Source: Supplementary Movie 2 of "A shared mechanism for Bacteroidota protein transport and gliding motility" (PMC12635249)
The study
The authors study how the gliding machinery of the soil bacterium Flavobacterium johnsoniae is connected to the cell-surface adhesin SprB, combining mutants, biochemistry, structure determination and single-molecule imaging in live cells.

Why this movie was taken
It compares SprB mobility in cells with mutations in gldK, which encodes a lipoprotein of the gliding/secretion apparatus. The paper substitutes two GldK cysteines, Cys285 and Cys343, by serine. The movie seems to show strains one after another; which strains appear, and in what order, is not certain from the caption. Bright spots are HaloTag-SprB labelled sparsely with the dye JFX650; cell bodies are not labelled. Cells are immobilised on 1% agarose pads. Raw greyscale epifluorescence, continuous exposure (30 ms frames, 33 fps), played in real time. The square field is 32.7 x 32.7 µm, with black borders at the sides; no scale bar or clock is visible in the first and last frames.

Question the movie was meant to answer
How do labelled SprB molecules behave over time, and does this differ between gldK backgrounds?

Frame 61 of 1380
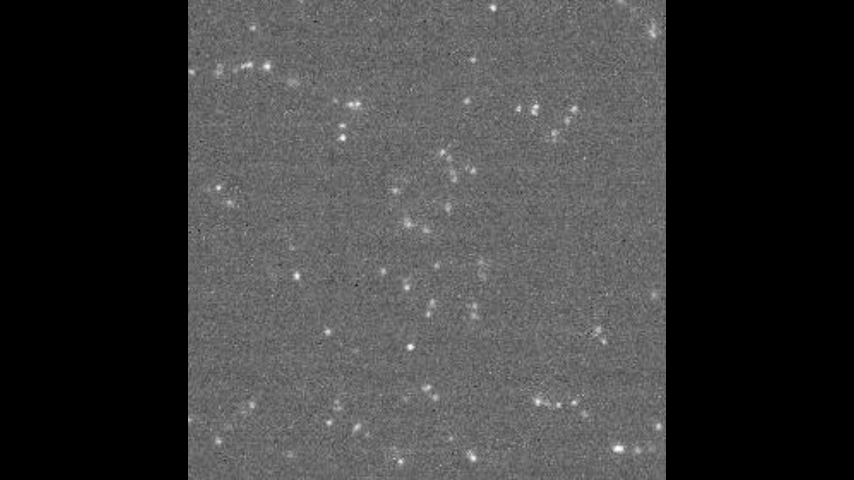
Flavobacterium johnsoniae glides without flagella or pili by carrying the giant adhesin SprB along its slender, rod-shaped body. In other work, the Type 9 secretion system exports SprB across the outer membrane. GldL-GldM motors in the inner membrane, powered by the proton gradient, then drive it along a helical path at about 2 µm/s [PMC8986121, PMC9870892]. When SprB grips a surface, the cell moves instead. GldK, an outer-membrane lipoprotein, forms periplasmic rings with GldN and may help couple motor to adhesin. Replacing Cys285 or Cys343 tests whether those residues, perhaps through disulfide bonds, are needed for this link.

The opening title card names these cells halo-sprB gldK(C285S). Many carry labelled SprB, so some adhesin has probably been exported, if the dye reaches only surface protein. The cells themselves are dark, but short files of spots, some spanning 3–5 µm, probably trace single rods bearing several molecules. Sharp spots likely lie near focus; faint, ring-like ones are probably on higher parts of cells. Motor-speed travel would cover only tens of nanometres in a 30 ms exposure, so the broader shapes need not mean motion. This single frame shows where SprB is, but cannot yet show whether it is moving.

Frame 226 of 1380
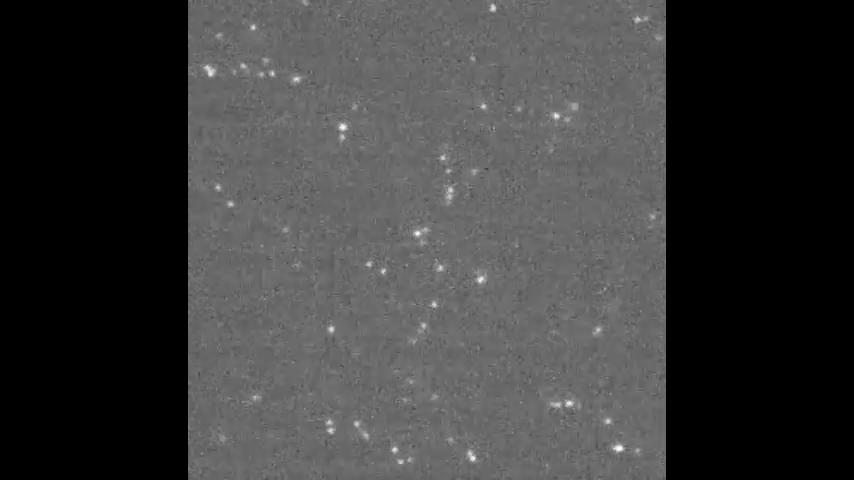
SprB is being carried along gldK(C285S) cells: over about 5 s roughly 60% of labelled adhesins travel, while the cells' inferred axes stay where they were. In the long file near one edge of the field, molecules bunch together, spread out and regroup within the same narrow track, as expected if adhesins travel both ways along one rod or a few aligned ones. Several adhesins keep one direction for 3–4 µm at about 0.6–0.9 µm/s, which is motor-driven transport rather than diffusion. In another file, one molecule runs out to the end of its track, probably a cell pole, and heads straight back, as a closed track would require. Alternating sharp and faint signals probably reflect helical travel between the near and far sides of a cell, although blinking could contribute.

The remaining 40% or so barely move, including one pair that holds its spacing throughout. Some of these lie off any travelled track and may be label outside cells; others may be uncoupled from motors or gripping the agarose. The widespread directed motion shows that GldK without the Cys285 thiol still supports a working motor–SprB link.

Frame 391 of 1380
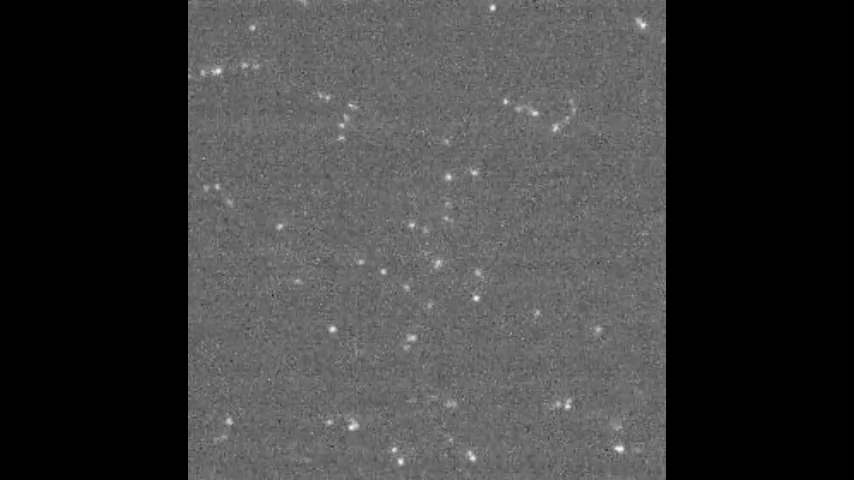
The machinery in gldK(C285S) cells keeps carrying SprB for another 5 s, and adhesins now differ clearly in pace. In the long file, molecules keep reshuffling at roughly 1 µm/s, on a track about 9–10 µm long that may be two rods end to end. On a curved track elsewhere, one adhesin finishes a run of more than 5 µm at about 0.75 µm/s, turns at the end, probably a cell pole, and travels back along the same path. That is what looping around the pole of a closed helical track would look like. Another adhesin moves about a micrometre, rests for more than a second, then sets off again the same way. Such stop-and-go travel probably reflects drag against the agarose or brief loss of engagement with a motor.

About 20 others have not moved for 10 s, including the close pair noted earlier, while neighbours travel past. That excludes stage drift and a general loss of motor power, and favours local engagement or attachment deciding which molecules move. Transport shows no clear decline, so losing the Cys285 thiol does not make it run down on this time scale.

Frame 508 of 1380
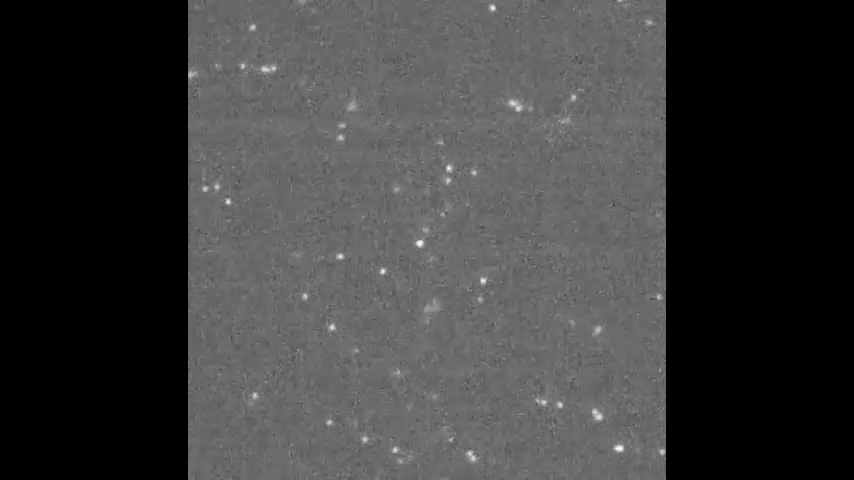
Motors in gldK(C285S) cells carry neighbouring adhesins in opposite directions along what is probably one rod. In a file of SprB molecules far out on one flank of the field, about 5–6 µm long, one molecule heads outward while others come inward, each covering roughly 1.5 µm in just under 2 s, and they end almost side by side. Opposing travel on a shared axis cannot be stage drift or the cell sliding. It fits the closed helical track proposed in other work [PMC9870892], whose outgoing and returning strands overlap in projection; here too, molecules reach the end of the track and turn straight back.

Several isolated adhesins run smoothly for 2–4 µm at about 0.6–1.2 µm/s in different directions. One travels about 2.5 µm, then stalls. Another group shifts about 3 µm, then becomes a broad, dim patch, probably carried to the upper side of its cell. Slower ones persist at about 0.4–0.5 µm/s, so drive or drag probably differs between molecules.

The same fixed fraction, about 40%, remains in place. The parent halo-sprB strain in the paper's companion movie runs at about 1.8 µm/s, so transport with GldK(C285S) is intact in kind but about half as fast, at least in these single fields.

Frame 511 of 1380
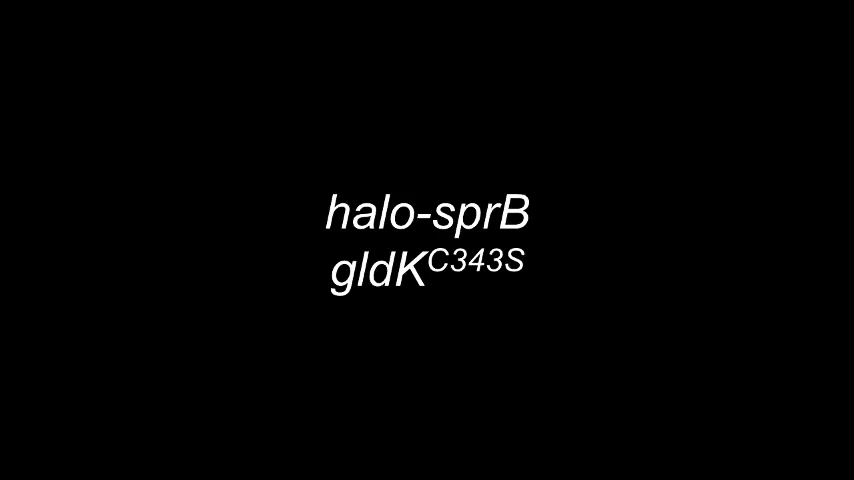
No cells are visible here: the movie has moved on to a new strain, named as halo-sprB gldK(C343S), so this interval says nothing about SprB movement. The opening card named the previous cells gldK(C285S), so each card introduces the cells that follow. The vigorous two-way transport seen so far therefore belongs to the Cys285 substitution, which serves as the comparison; native GldK has not been shown.

Cys343 to serine is a small change, swapping a thiol for a hydroxyl, but serine cannot form a disulfide or another thiol-dependent bond. The next cells therefore test whether that chemistry matters at this residue. Continued two-way travel at about 1 µm/s would mean Cys343 is as dispensable for transport as Cys285. Plentiful but stationary or randomly wandering adhesins would point to SprB that is exported yet uncoupled from the motors. Very few labelled adhesins would suggest weak export or expression, although uneven labelling could also thin them out.

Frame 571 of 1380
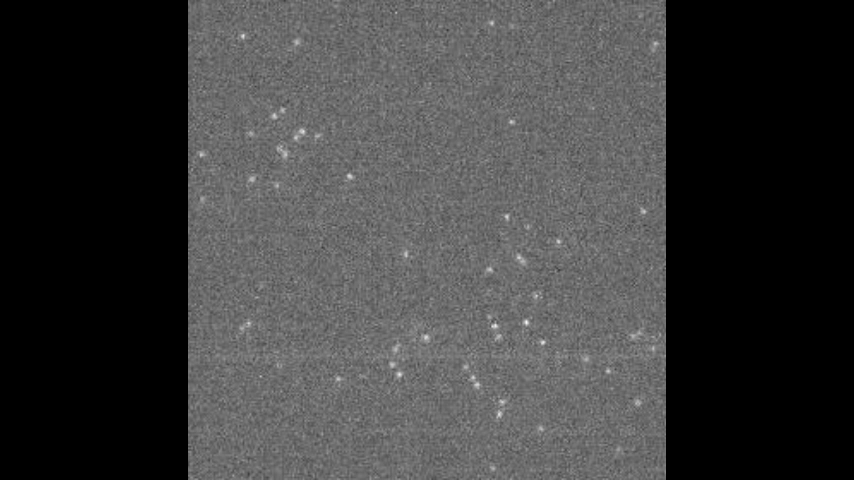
Cells of the strain just named, most likely gldK(C343S), still display SprB: around 40 labelled molecules or small groups are scattered over the field. If the dye reaches only surface protein, GldK lacking the Cys343 thiol still supports export of this very large adhesin through the Type 9 system. That weakens the severe export-failure outcome, though a count without visible cells cannot exclude a partial defect, and some signals could be dye stuck to the agarose.

Several groups of two or three adhesins line up over about 1–2 µm, probably sharing single rods, so SprB is not confined to one spot per cell. Most signals are compact, with fewer broad, ring-like ones than in the first strain; this may reflect adhesins lying near the focal plane and says little about their mobility.

This is the first view of these cells, so whether motors still move SprB remains open. The test is whether these aligned groups reshuffle or keep their spacing.

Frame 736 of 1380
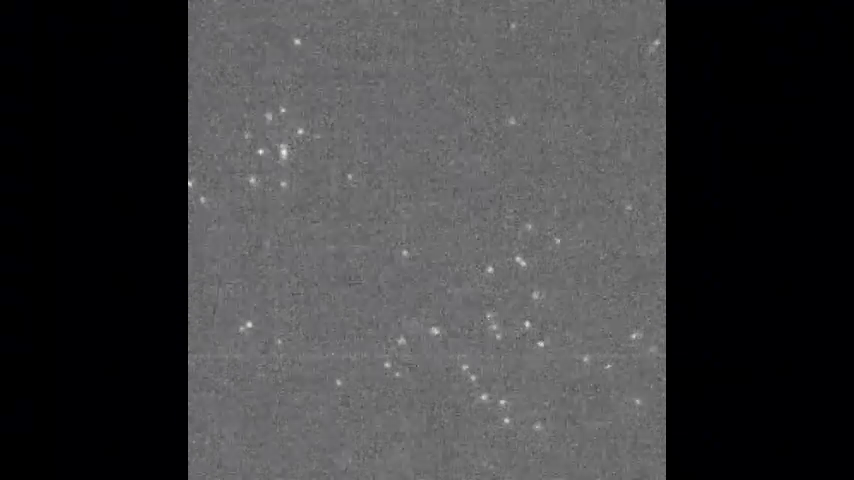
SprB transport has largely failed in these cells, probably *gldK*(C343S). Over 5 s most adhesins stay within a fraction of a micrometre of their starting points, and the aligned groups mostly keep their spacing instead of reshuffling as in the first strain. Export without efficient coupling to the motors is the simplest reading: losing the Cys343 thiol may disturb GldK's link from motor to adhesin, though loss of motor drive itself is not excluded.

Some movement remains. In one file of three, the end molecule creeps outward by about 1 µm (roughly 0.2 µm/s) while the other two stay put, so its cell is probably not sliding. A neighbouring adhesin shifts about 0.7 µm, and a signal near one edge seems to wander both ways, if it is one molecule. This could be weak drive or slow diffusion. The widespread stillness argues against free diffusion and suggests SprB is held, perhaps by surface contact or its outer-membrane anchor. Spots that vanish or appear in place are probably bleaching or blinking.

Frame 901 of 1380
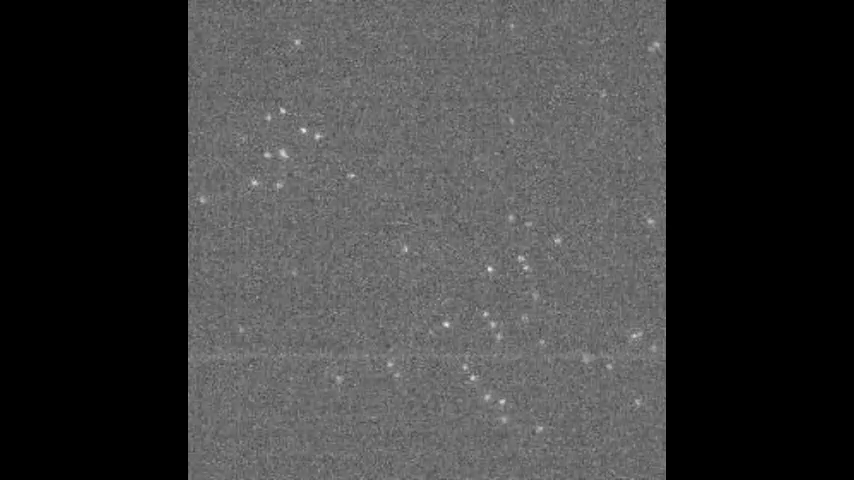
SprB stays largely immobile for another 5 s in these probable *gldK*(C343S) cells. Most molecules end within about 0.3 µm of where they began, and aligned groups keep nearly the same spacing, so the block on transport looks persistent rather than a brief pause.

The exceptions are informative. One compact signal resolves into two molecules over about a second; one advances roughly 0.7 µm, then stalls. A neighbouring pair elsewhere also draws apart by up to about 1 µm. These could be short, failed engagements with a motor, or loosely held adhesins drifting.

Near one edge, a signal hops back and forth by 2–3 µm along what seems to be a single cell axis, reversing several times in under a second each. That suggests unpowered diffusion along one rod more than steady transport, although blinking of separate molecules could mimic it. Residual motor drive in a few cells therefore remains possible. Isolated signals seen only briefly are probably loose dye or shed protein.

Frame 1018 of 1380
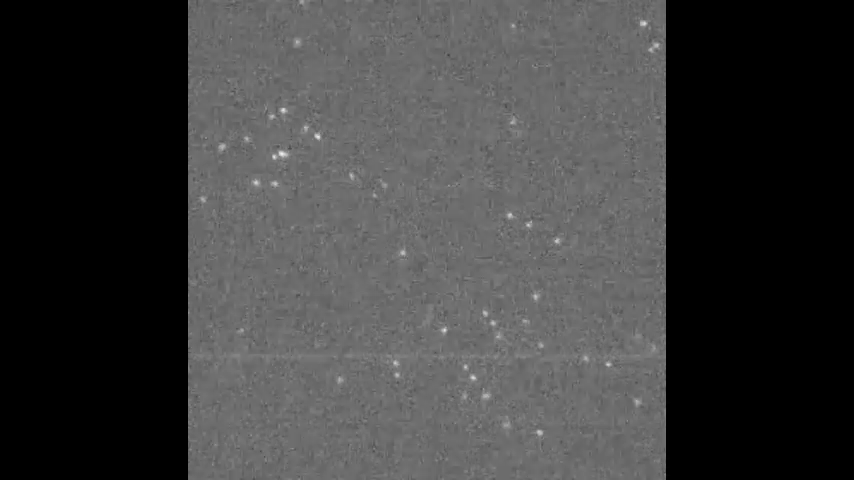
Most SprB still goes nowhere during these 3.5 s in the gldK(C343S) cells. A file of three molecules and a pair just beyond it keep their spacing almost exactly, and others shift by only about 0.3–0.5 µm. So this adhesin stays held but undriven, for over 13 s now.

One signal near the edge shifts by 2–3 µm net, but not as a steady run. It moves out about 2 µm, falls back by more than a micrometre, advances again, hovers near one place for about a second, then hops out and back once more. Another signal near the opposite edge keeps hopping along its rod. If each is one molecule, this is the wandering of an unpowered, loosely held adhesin, unlike the straight runs of the C285S cells. Elsewhere a dim, smeared signal changes place around a nearly fixed adhesin, probably a second SprB diffusing freely.

Several fixed signals vanish without moving first, three of them close together within about 2 s. That fits dye bleaching better than transport or release, while brief newcomers are probably loose dye or shed protein.

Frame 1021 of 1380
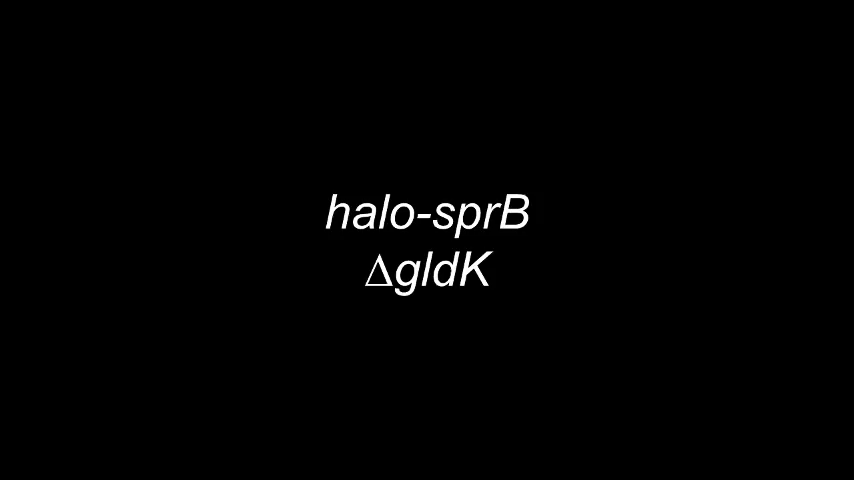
No cells are visible now: the movie has switched strains again, to one named halo-sprB ΔgldK, so SprB cannot be followed over this interval. This is the third card, and each has come just before the cells it names, so the largely stationary adhesins just seen belong to gldK(C343S) and the travelling ones before them to gldK(C285S).

Deleting *gldK* removes the whole lipoprotein rather than one thiol. In other work, *gldK* mutants are nonmotile and completely deficient in secreting SprB [PMC9870892], so SprB should scarcely reach the surface. If the next cells carry few labelled molecules, the many in C343S were probably true surface SprB, and that mutant would be separating export from transport. If fixed spots are just as plentiful, dye stuck to agarose or labelling inside cells becomes a serious explanation for the immobile signals. Any sustained travel would be unexpected, and would suggest SprB can move without GldK.

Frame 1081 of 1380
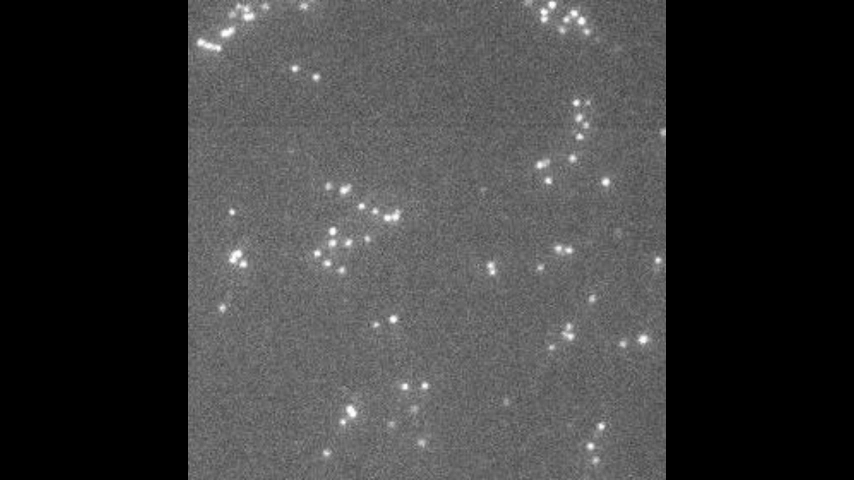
Cells introduced as ΔgldK still carry plentiful Halo-SprB label, contrary to my expectation that losing GldK would leave few labelled molecules. About 75 spots are resolved, more than in the C343S field. They also stand out nearly twice as far above the background, so dye dose or illumination probably differs and the counts cannot be compared as SprB levels. Many form short files or clusters a few micrometres across, more like molecules on or in neighbouring rods than dye scattered over agarose.

Two explanations remain. SprB may reach the surface without GldK, or, given that other work finds SprB secretion abolished in this mutant [PMC9870892], the dye may cross the outer membrane and label SprB trapped inside. I favour the second, but these frames cannot separate them. My earlier inference that labelled spots in C343S prove successful export is therefore weakened, and its immobility could partly reflect trapped protein.

This first view cannot show mobility. Without GldK, I expect no sustained travel, only fixed positions or confined diffusion.

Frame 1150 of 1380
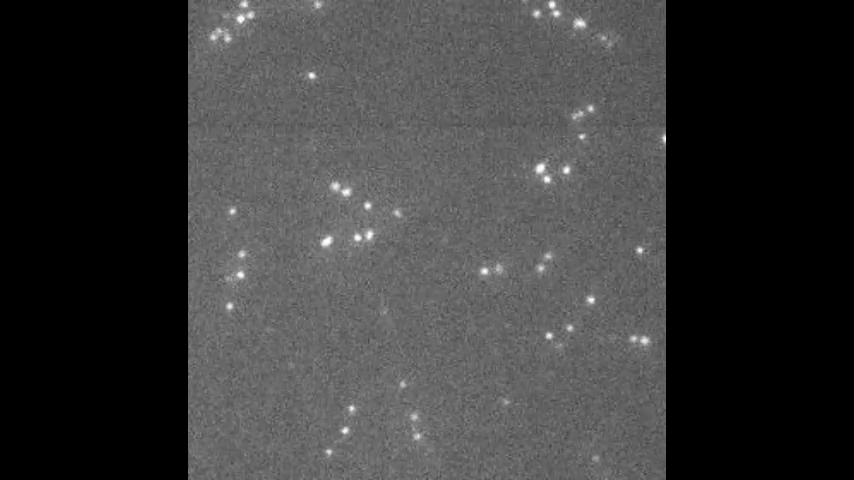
SprB is mobile in these cells introduced as ΔgldK: over about 2 s most labelled molecules change position, more than in C343S, while the groups stay within similar bounds. Much of the movement looks like confined wandering. One molecule moves out about 0.9 µm and returns; another pair shifts about 1.2 µm along its line, then comes back. A tight cluster loosens, and a close pair opens to about 1 µm.

Diffusion of unexported SprB in the periplasm is my preferred guess, with the cell envelope setting the limits. A few molecules advance 1–1.5 µm in one direction, one at about 0.8 µm/s past a nearly fixed neighbour, so GldK-independent drive is not excluded in so short a view.

If trapped SprB wanders like this, the stationary C343S molecules are probably in a different, held state, which weakens my suggestion that they were merely trapped. Fewer signals remain, probably mainly through bleaching.

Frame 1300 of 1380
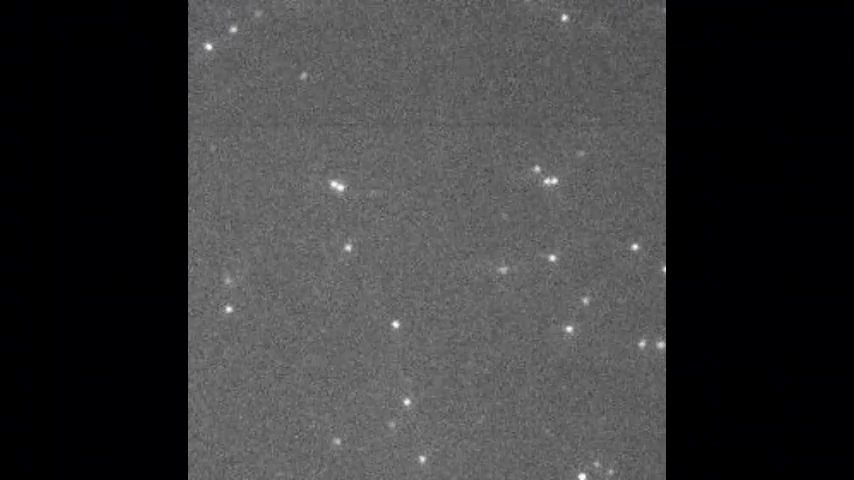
SprB without GldK keeps wandering within limits for another 4.5 s, rather than making the long runs seen in the first strain. Two neighbours draw apart from about 0.8 to 2 µm, close to 0.9 µm, then part again. Elsewhere a tight trio reshuffles within about 2 µm, while an isolated molecule drifts nearly 1 µm over about 3 s and turns partly back. Repeated reversals at micrometre scale fit unpowered diffusion inside a cell envelope. This weakens my earlier allowance for drive from one-way advances, though weak drive is not excluded.

One molecule moves about 1.5 µm outward along a file, then stays near the same place, perhaps at a cell pole; a few others barely move.

Most spots stay compact, so motion is slow within a 30 ms exposure, probably slower than a small, free periplasmic protein. SprB's huge size or membrane association could explain this; whether it is trapped or exported remains open. Signals drop to about 25, several fading near where they were, probably by bleaching.

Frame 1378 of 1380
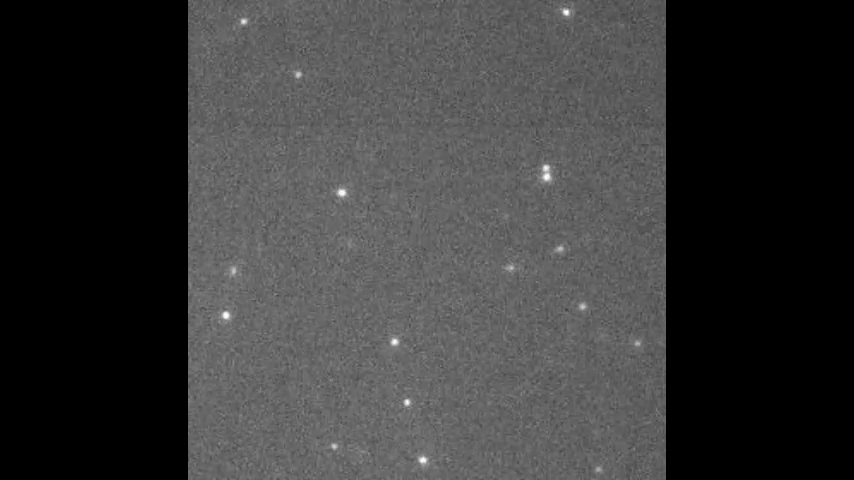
SprB without GldK keeps wandering to the end of the movie, over these last 2.4 s. Near one corner of the field, a molecule moves out and back by roughly 0.7 µm. Two molecules probably on one rod close from about 1.7 to 0.9 µm within half a second before one signal is lost. In another group, two neighbours swing from slanted to nearly crosswise, suggesting movement around the envelope as well as along it.

One adhesin advances about 1.6 µm in 1.6 s, then halts. That matches motor speed, but a diffusing molecule can also make one such run among many reversals. Signals drop to about 16, several vanishing in place, as bleaching would produce.

Together, the strains show three behaviours: sustained two-way travel in *gldK*(C285S), mostly held SprB in *gldK*(C343S), and confined wandering without GldK. Cys343 matters for transport far more than Cys285, and its loss does not simply mimic GldK loss; SprB may be caught in a stalled intermediate. Whether the deletion traps it inside remains unresolved.

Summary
*Flavobacterium johnsoniae* glides by moving the giant adhesin SprB along its surface. In other work, Type 9 secretion exports SprB and proton-driven GldL-GldM motors propel it at about 2 µm/s [PMC8986121, PMC9870892], perhaps coupled through periplasmic GldK-GldN rings. Title cards name each strain before its cells.

In *gldK*(C285S) (about 2–15 s), roughly 60% of labelled SprB travelled. Molecules ran straight for 2–5 µm, mostly at 0.6–1.2 µm/s (median about 0.9), passed each other in opposite directions on what was probably one rod, and turned back at track ends. The rest stayed fixed.

In *gldK*(C343S) (about 17–31 s), SprB was still plentiful but mostly held: molecules typically ended within about 0.1 µm of where they began over 3.5–5 s, and aligned groups kept their spacing. A few crept, and one or two near the edges hopped back and forth along a rod.

In Δ*gldK* (about 33–42 s), SprB wandered and reversed, usually within about 1–2 µm, with an occasional run near motor speed. Signal counts fell from about 75 to 16–19, probably mainly by bleaching. Whether this SprB was exported or trapped inside is unresolved.

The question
Largely answered for behaviour. SprB differs clearly between the three backgrounds: sustained two-way travel in C285S (frames 61–508), mostly held in C343S (571–1018) and confined wandering in Δ*gldK* (1081–1378). About half of tracked time was mobile in C285S, about 3% in C343S and about 70% in Δ*gldK*. Mobile molecules were directed in C285S, but spread no faster than a random walk in the other two. So Cys343 is needed for normal transport, Cys285 is not essential, and losing Cys343 does not simply mimic losing GldK.

The movie does not show why. It cannot separate lost coupling from lost motor drive, surface SprB from trapped SprB, or a broken disulfide from another effect of the substitution. It has no native-GldK segment, and each background is one short field without visible cells.

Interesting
1. SprB was held more firmly in C343S cells than in cells without GldK. In the paper's other movies, SprF cysteine mutants hold SprB in much the same way, and most SprB is also slow in Δ*porG*. Another caption calls Cys356 of PorK, the *P. gingivalis* relative of GldK, PorG-reactive. Cys343 may therefore help link GldK to PorG, SprF and SprB, leaving SprB held but undriven when the link fails. The contrast is clear; the mechanism is a guess. Test: track many molecules per strain, check GldK and SprB levels, and look for a disulfide between GldK and PorG.

2. SprB label was plentiful and mobile without GldK, though *gldK* mutants are reported not to secrete SprB [PMC9870892]. It may be unexported protein diffusing slowly in the periplasm, if the dye crosses the outer membrane; surface SprB is the alternative. I am confident of the mobility, not the location. Test: protease shaving or an impermeant Halo dye, plus a no-HaloTag control; proton-motive-force uncouplers would test whether the occasional runs need power.

3. C285S transport ran at about half the speed of the parent halo-sprB strain in the paper's companion movie (median about 0.9 against 1.8 µm/s), and about 40% of its signals stayed fixed. The substitution may weaken drive, or cells, temperature or agarose contact may differ between fields. I am confident of the speeds here, unsure of the cause. Test: measure both strains side by side with cell outlines, vary surface adhesion, and measure switching between moving and stalled states.

